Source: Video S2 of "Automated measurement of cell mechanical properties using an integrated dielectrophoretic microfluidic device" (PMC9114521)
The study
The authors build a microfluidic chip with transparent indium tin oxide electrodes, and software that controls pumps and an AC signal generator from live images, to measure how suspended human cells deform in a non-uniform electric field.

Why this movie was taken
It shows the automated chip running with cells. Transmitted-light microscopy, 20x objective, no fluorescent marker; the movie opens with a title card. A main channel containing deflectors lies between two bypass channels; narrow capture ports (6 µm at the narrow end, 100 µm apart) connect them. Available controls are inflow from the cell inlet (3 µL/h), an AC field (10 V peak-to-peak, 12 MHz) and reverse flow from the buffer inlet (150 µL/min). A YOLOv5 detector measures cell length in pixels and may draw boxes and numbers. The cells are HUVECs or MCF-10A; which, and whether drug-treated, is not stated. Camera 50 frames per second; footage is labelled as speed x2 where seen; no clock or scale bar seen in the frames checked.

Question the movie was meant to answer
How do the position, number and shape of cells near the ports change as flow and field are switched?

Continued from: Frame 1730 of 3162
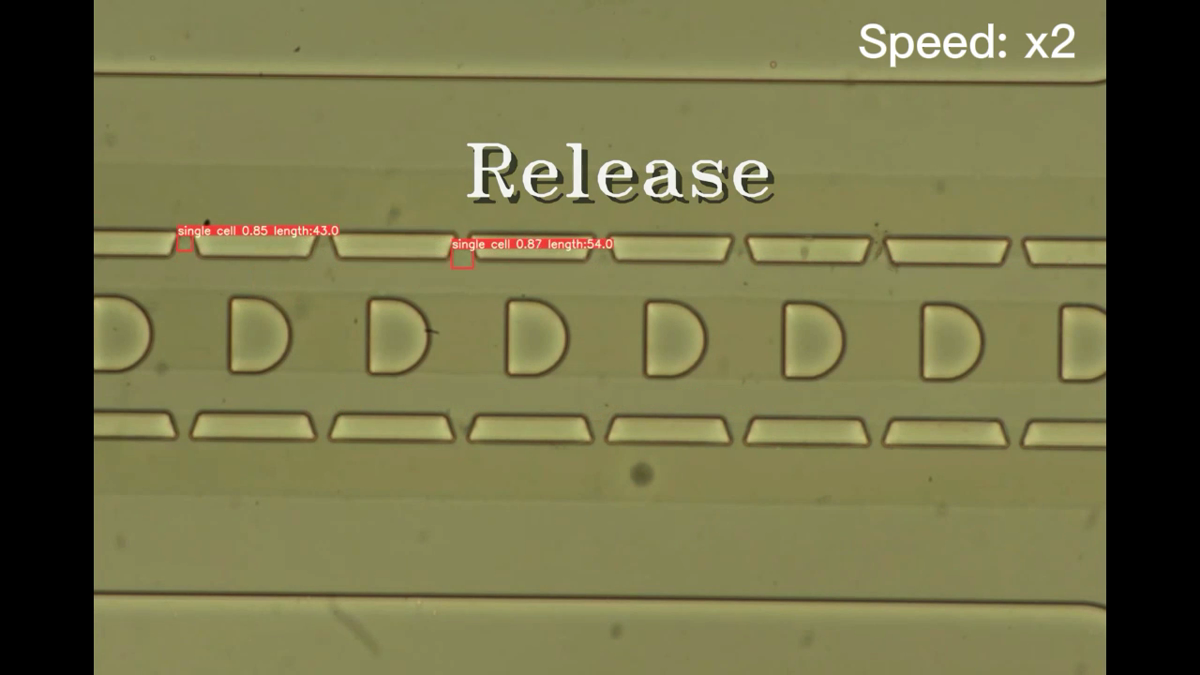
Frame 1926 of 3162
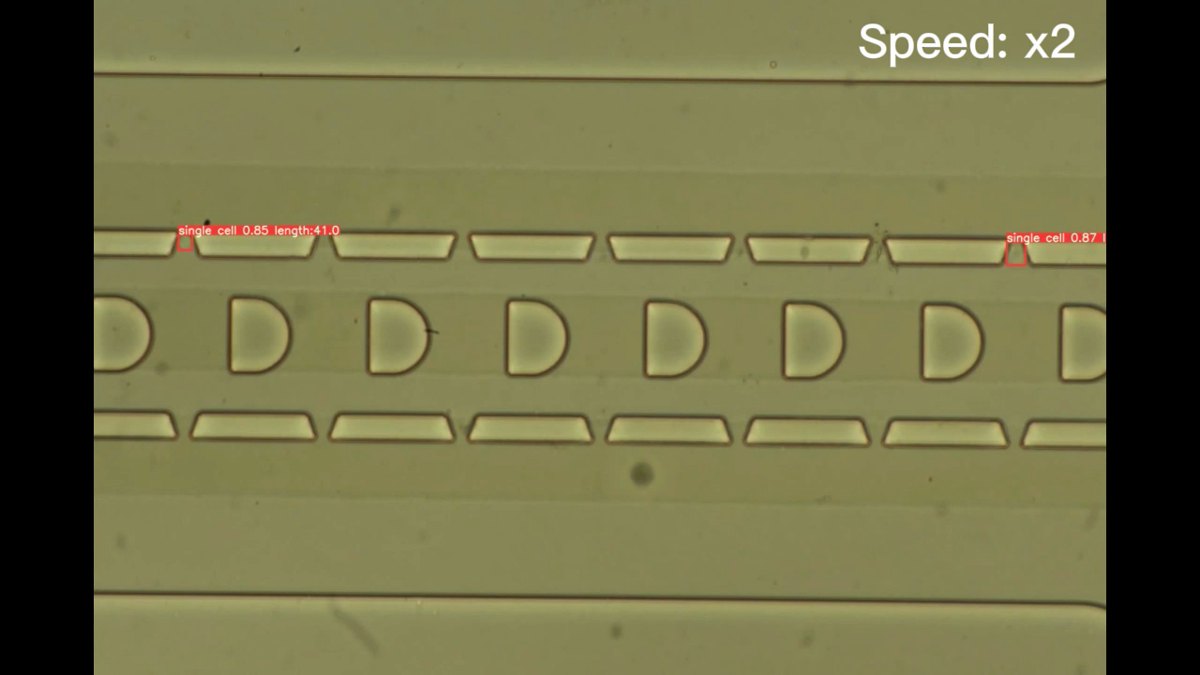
Release finishes clearing almost all the cells, and the ports begin to refill. The cell reading 54, which sat at the mouth of its port and partly in the main channel, is soon gone; it was probably already on its way out. Reverse flow also seems to work on the bypass: a small cell there, at 42, appears in the narrow end of a nearby empty port, moves a few micrometres toward the main channel, and is gone. It was probably drawn back through the outlet, the reverse of an escape.

The other remaining cell reads 41–44 and is small but mobile. It again moves out to its port mouth as release ends, then returns to the narrow end within a few frames. It was therefore neither wedged nor firmly stuck; the reverse flow through its port, far from the inlet, was probably too weak or too brief to carry it away. A dead cell or a membrane fragment misread as a cell remains possible. Either way, it starts the second cycle with a history of loading, making it a poor baseline.

As it slips back, a new cell seats in the most upstream visible port on the same side and stays, its length cut off by the edge of view. Inward flow has therefore probably resumed before the capture caption. The opposite side remains empty, and with so few cells nothing can yet be said about stretch.

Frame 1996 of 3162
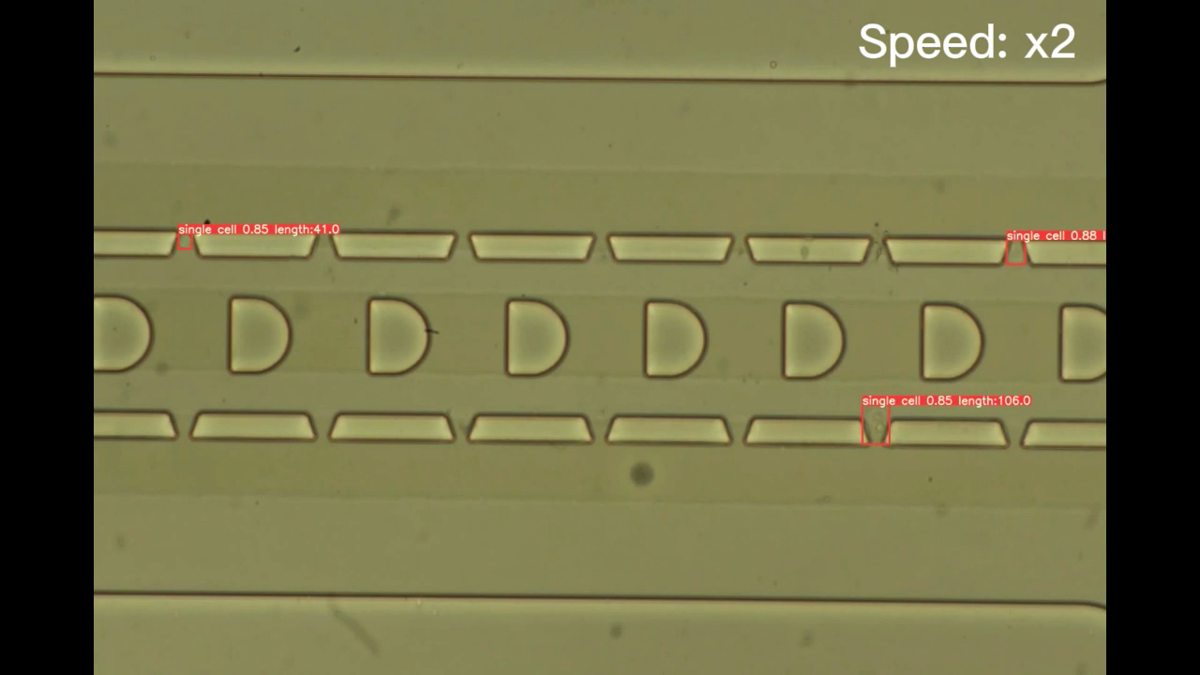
Inflow is again loading both sides, but retention still depends on the individual cell. A cell seats two ports downstream of the most upstream captive and reads 50 to 52, within detector flicker, while it slides steadily toward the outlet. It then takes an hourglass shape, with a lobe already in the bypass, and its port is empty by the end. Its length barely changes because it narrows and moves through rather than elongating in place, so a steady length does not mean a stable captive. A cell detected in the adjacent bypass meanwhile cannot be this one, because the port was still occupied then; it strengthens the case that bypass cells can come from elsewhere.

Across the channel, a large granular body fills a port from narrow end to beyond its mouth, at 99 and then 104–109. The detector calls it a single cell, but about 30 µm is roughly twice a typical captive, so it is probably a doublet or small clump rather than a stretched cell. The small cell that survived release remains in its narrow end at 41.

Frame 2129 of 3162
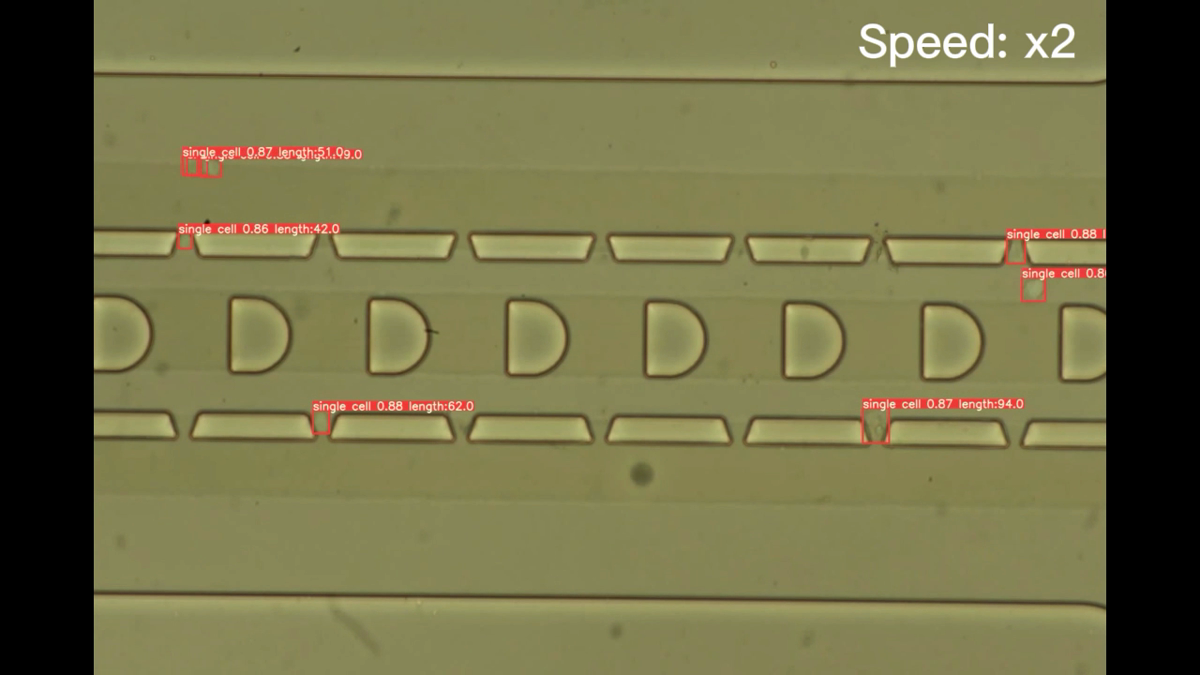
Inflow keeps loading the ports, and the large granular body packs itself in. Its length falls from 106 through 101 to 97, then more slowly to 94, a steady decline beyond detector flicker. Pressure is probably pushing its outer part into the funnel while a viscous cytoplasm, or two cells sliding together, yields ever more slowly. This favours a compliant clump over a stretched cell, though a large single cell remains possible.

A loose cell passes the deflectors beside this port without being caught there. Farther downstream on the same side, another cell seats at about 57 and reaches 62, probably settling into the taper. Opposite, the most upstream captive stays put while a loose cell arrives just outside its mouth. The small survivor holds at 41–42.

Two cells enter the bypass at the downstream end of the view and drift slowly back toward the inlet end, close together, at about 49–51. The bypass flow therefore runs opposite to the main channel. They did not come from any visible port, so bypass cells can certainly originate farther along, either as escapees from later ports or as cells that passed every port and rounded the channel's end.

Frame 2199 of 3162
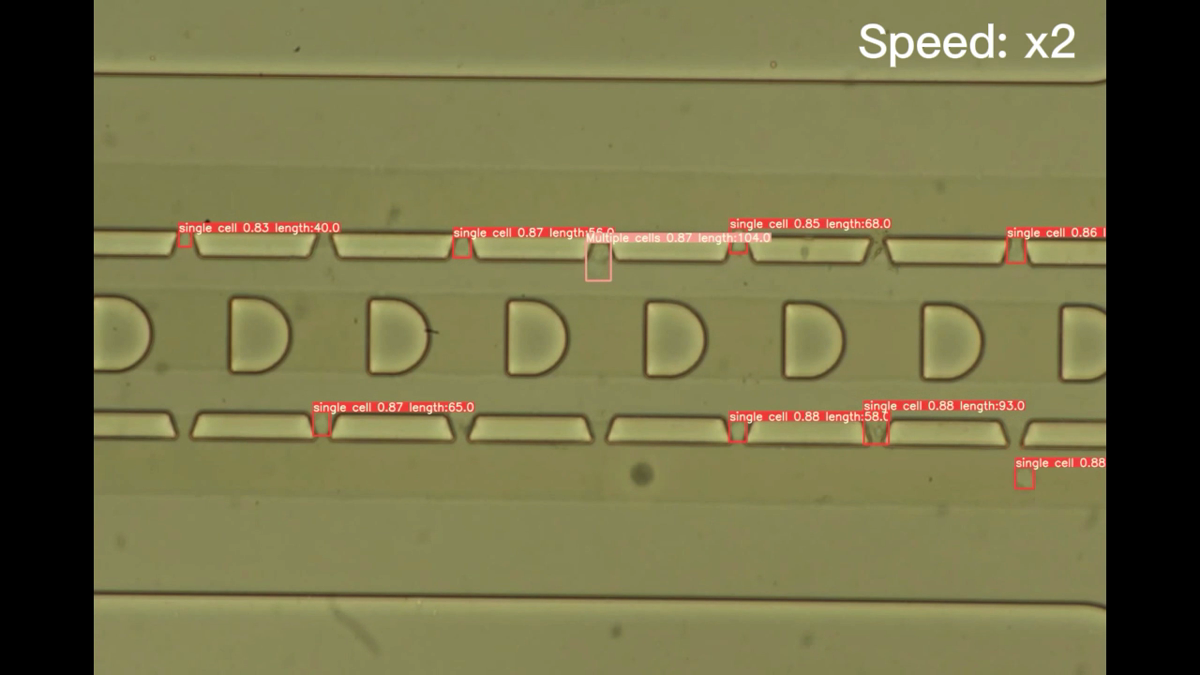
Inflow loads more ports while pressing some captives through, giving the clearest escape so far. A cell seats in the most upstream visible port on the sparser side, remains briefly, and is then detected in the bypass directly outside that port, now empty. It almost certainly squeezed through the 6 µm outlet intact, so its cortex and cytoplasm yielded quickly.

Opposite, two newly seated cells lengthen under loading. One goes from 52 to 56; the other goes from 60 to 68 as it shifts into the narrow end, and its front already reaches beyond the outlet at the end, so it is being extruded. The downstream cell on the sparser side rises from 62 to 65, whereas the granular body is nearly steady at 93. With no field label visible, pressure explains this.

A pair already together in the main channel enters one port as "multiple cells" and holds at 104, one cell behind the other. Cells can therefore arrive as doublets, probably stuck together, and this length reflects stacking rather than stretch. Another port gains a cell at 58; the small survivor stays near 40.

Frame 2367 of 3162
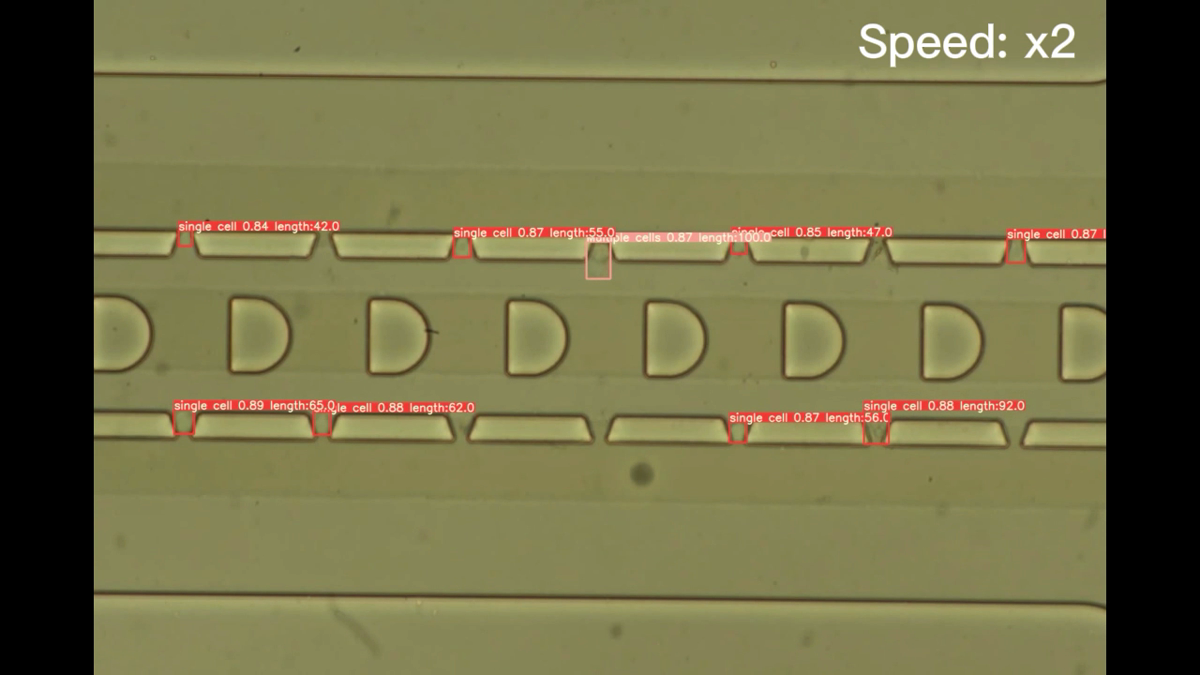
Inflow has brought most captives to a new standoff with pressure, after one more loss. The cell that had crept to 68 is squeezed out in plain view: pinched in the outlet with a growing lobe in the bypass, it reads 74 and then 79 before it is gone, within about 20 frames. Its port stands almost continuously empty, apart from a brief sighting at 53, until a smaller newcomer seats at 49 and settles at 47. The highest single-cell lengths under loading therefore mark a cell in passage, not one held in place.

Opposite, a cell fills the port nearest the downstream edge of view and goes from 60 to 64–65, probably settling into the taper. Its neighbour eases from 65 to 61–62 and holds. The granular body stays near 92, apart from a brief dip, so its packing has largely finished. The stacked pair drifts only slightly, to about 100.

A short cell, 42–43, passes along the bypass while nearby captives stay seated, so it probably came from ports farther along the main channel. Nothing yet suggests a collective field response.

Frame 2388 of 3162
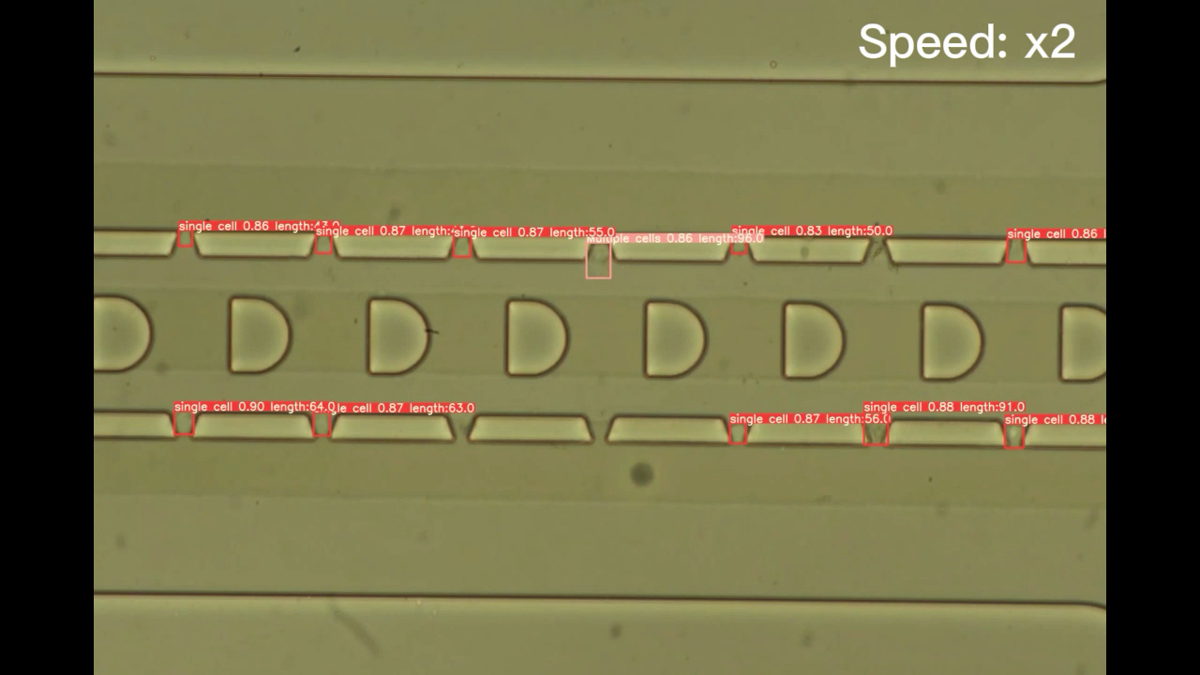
Inflow is still filling the chip, and captives already in place hardly deform. A cell seats quickly in the most upstream visible port on the sparser side, and another enters the port next to the small survivor, so only the debris-flanked port and two neighbouring ports opposite remain without a detected cell.

In between, a loose cell reading 45 appears just outside an occupied port and is gone by the end, while the captive there stays at 54–55. This filled port did not hold the passing cell, so it did not stack. It is probably the cell now in the adjacent port, which lies next along the flow, though its path between them is not visible.

The newcomer that had settled at 47 edges up to 50. This small rise may be slow creep. The stacked pair shortens to about 96, probably by packing, though its reading flickers. Other captives stay within flicker, so no field response appears.

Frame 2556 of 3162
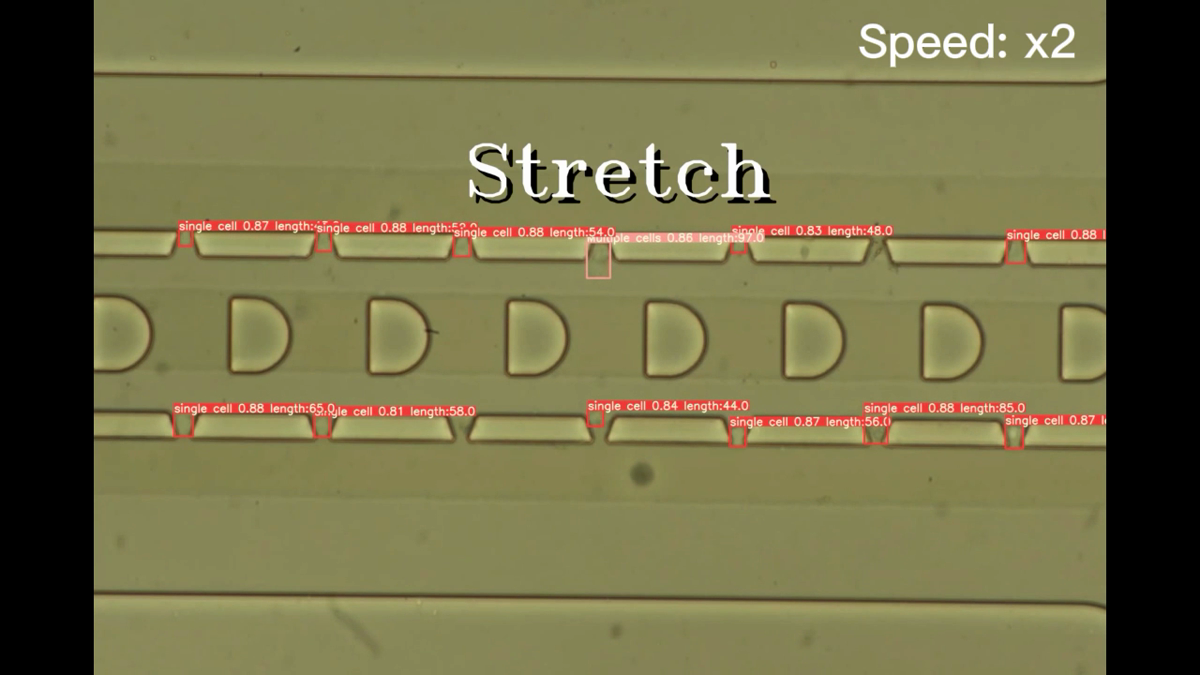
Inflow brings the captives close to a pre-stretch standoff, and the caption's arrival has not yet changed most of them. The cell that had just entered beside the small survivor lengthens early, from the low 40s to about 52, as it slides into the taper, then holds at 51–52. This fast seating followed by a plateau reflects confinement rather than field stretch.

On the sparser side, a small cell lodges off-centre at the mouth of an empty port and stays at 38–44. It is scarcely squeezed, so leak flow or wall adhesion probably holds it. Its neighbour two ports downstream shortens from 63 to 58 early, then steadies, probably from deeper packing. The granular body falls from about 90 to 85, mostly at the end, which is opposite to stretching and may be further repacking.

The supposed creeper that reached 50 is back at 47–48, so I overread flicker as creep. No captive has shifted outward as in the first stretch.

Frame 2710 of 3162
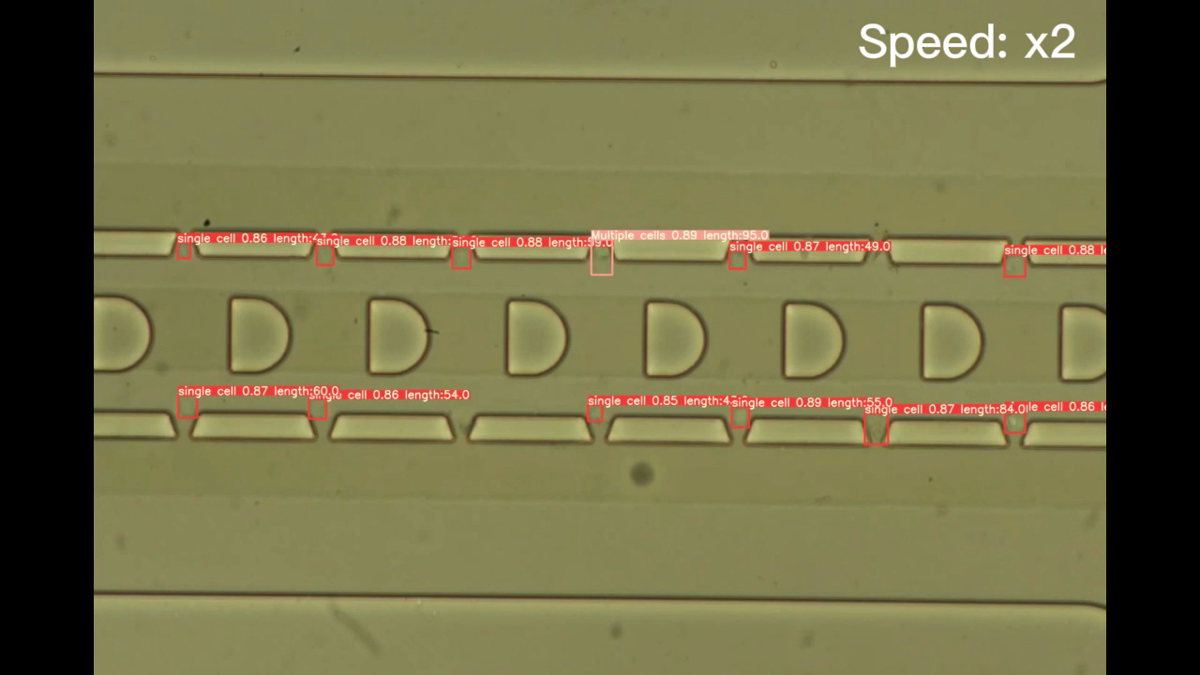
The captives repeat the first cycle's response: most move out of the narrow ends toward the main channel and then hold there. Two on the sparser side shorten as they move (65 to 57, then 60; 58 to 53, then 50–52), so cortical tension probably rounds them as confinement eases. Opposite, the cell beside the small survivor falls from 52 to 48 and then, without leaving its new seat, lengthens gradually through 50 and 53 to 55–56, about 15%. Its neighbour climbs from about 55 to 59 in the same period. Rounding followed by slow elongation at the mouth, beyond the starting length, is what field stress on a viscoelastic cortex and cytoplasm would give, and is the best candidate so far. Most others stay flat, and slight reseating cannot be excluded.

No loose cells cross the channel after the shift, so inflow has probably stopped. Repetition ties the shift to the stretch step, through reduced inward pressure, dielectrophoresis or both. The timing is uneven: the most upstream cell on the sparser side follows about 30 frames later, and its neighbour beyond the granular body lets go only near the end, still at 55. Wall friction or adhesion probably delays them. The granular body stays packed at 84.

The small survivor also moves outward, as it did in the first stretch.

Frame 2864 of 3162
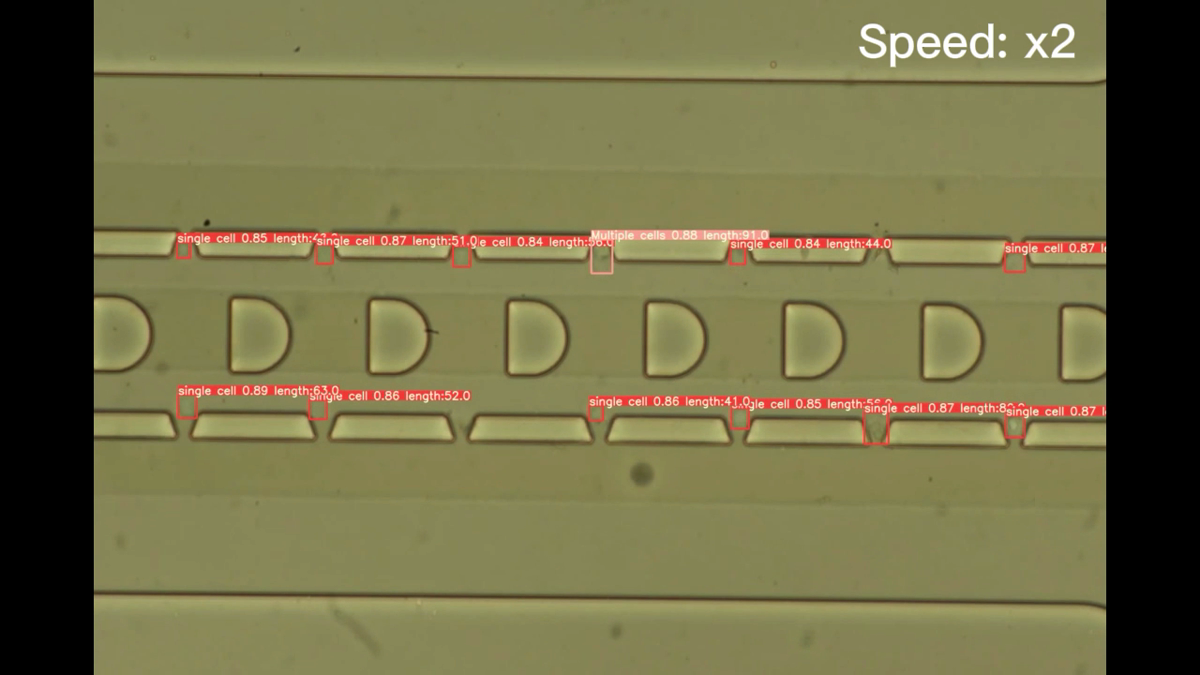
The captives first hold their stretch-step seats, and a few lengthen slightly, then by the end many begin slipping back toward the narrow ends. The late-releasing cell beside the granular body climbs steadily from 55 to 58–59, and the granular body goes from 84 to 87, reversing its long decline. Opposite, the two cells that had lengthened earlier have reached a plateau: one reads 54 where it can be read, its neighbour 58–60. Slow yielding of cortex and cytoplasm under electrical stress, then balance, would fit, though changes this small are near detector flicker, and a neighbour farther downstream stays flat at 52–55.

At the end, several fall together: the late-releasing cell reads about 56, the granular body drops to the low 80s, the two plateau cells go to 51 and 56, and another goes from 49 to 44. The most upstream captives on both sides also move inward, much as before the first release. The field has therefore probably gone off or inflow resumed; elastic recoil and deeper confinement would both shorten cells. The stacked pair drops earlier, from 96 to 90, so repacking may explain that. No captive has been flushed out.

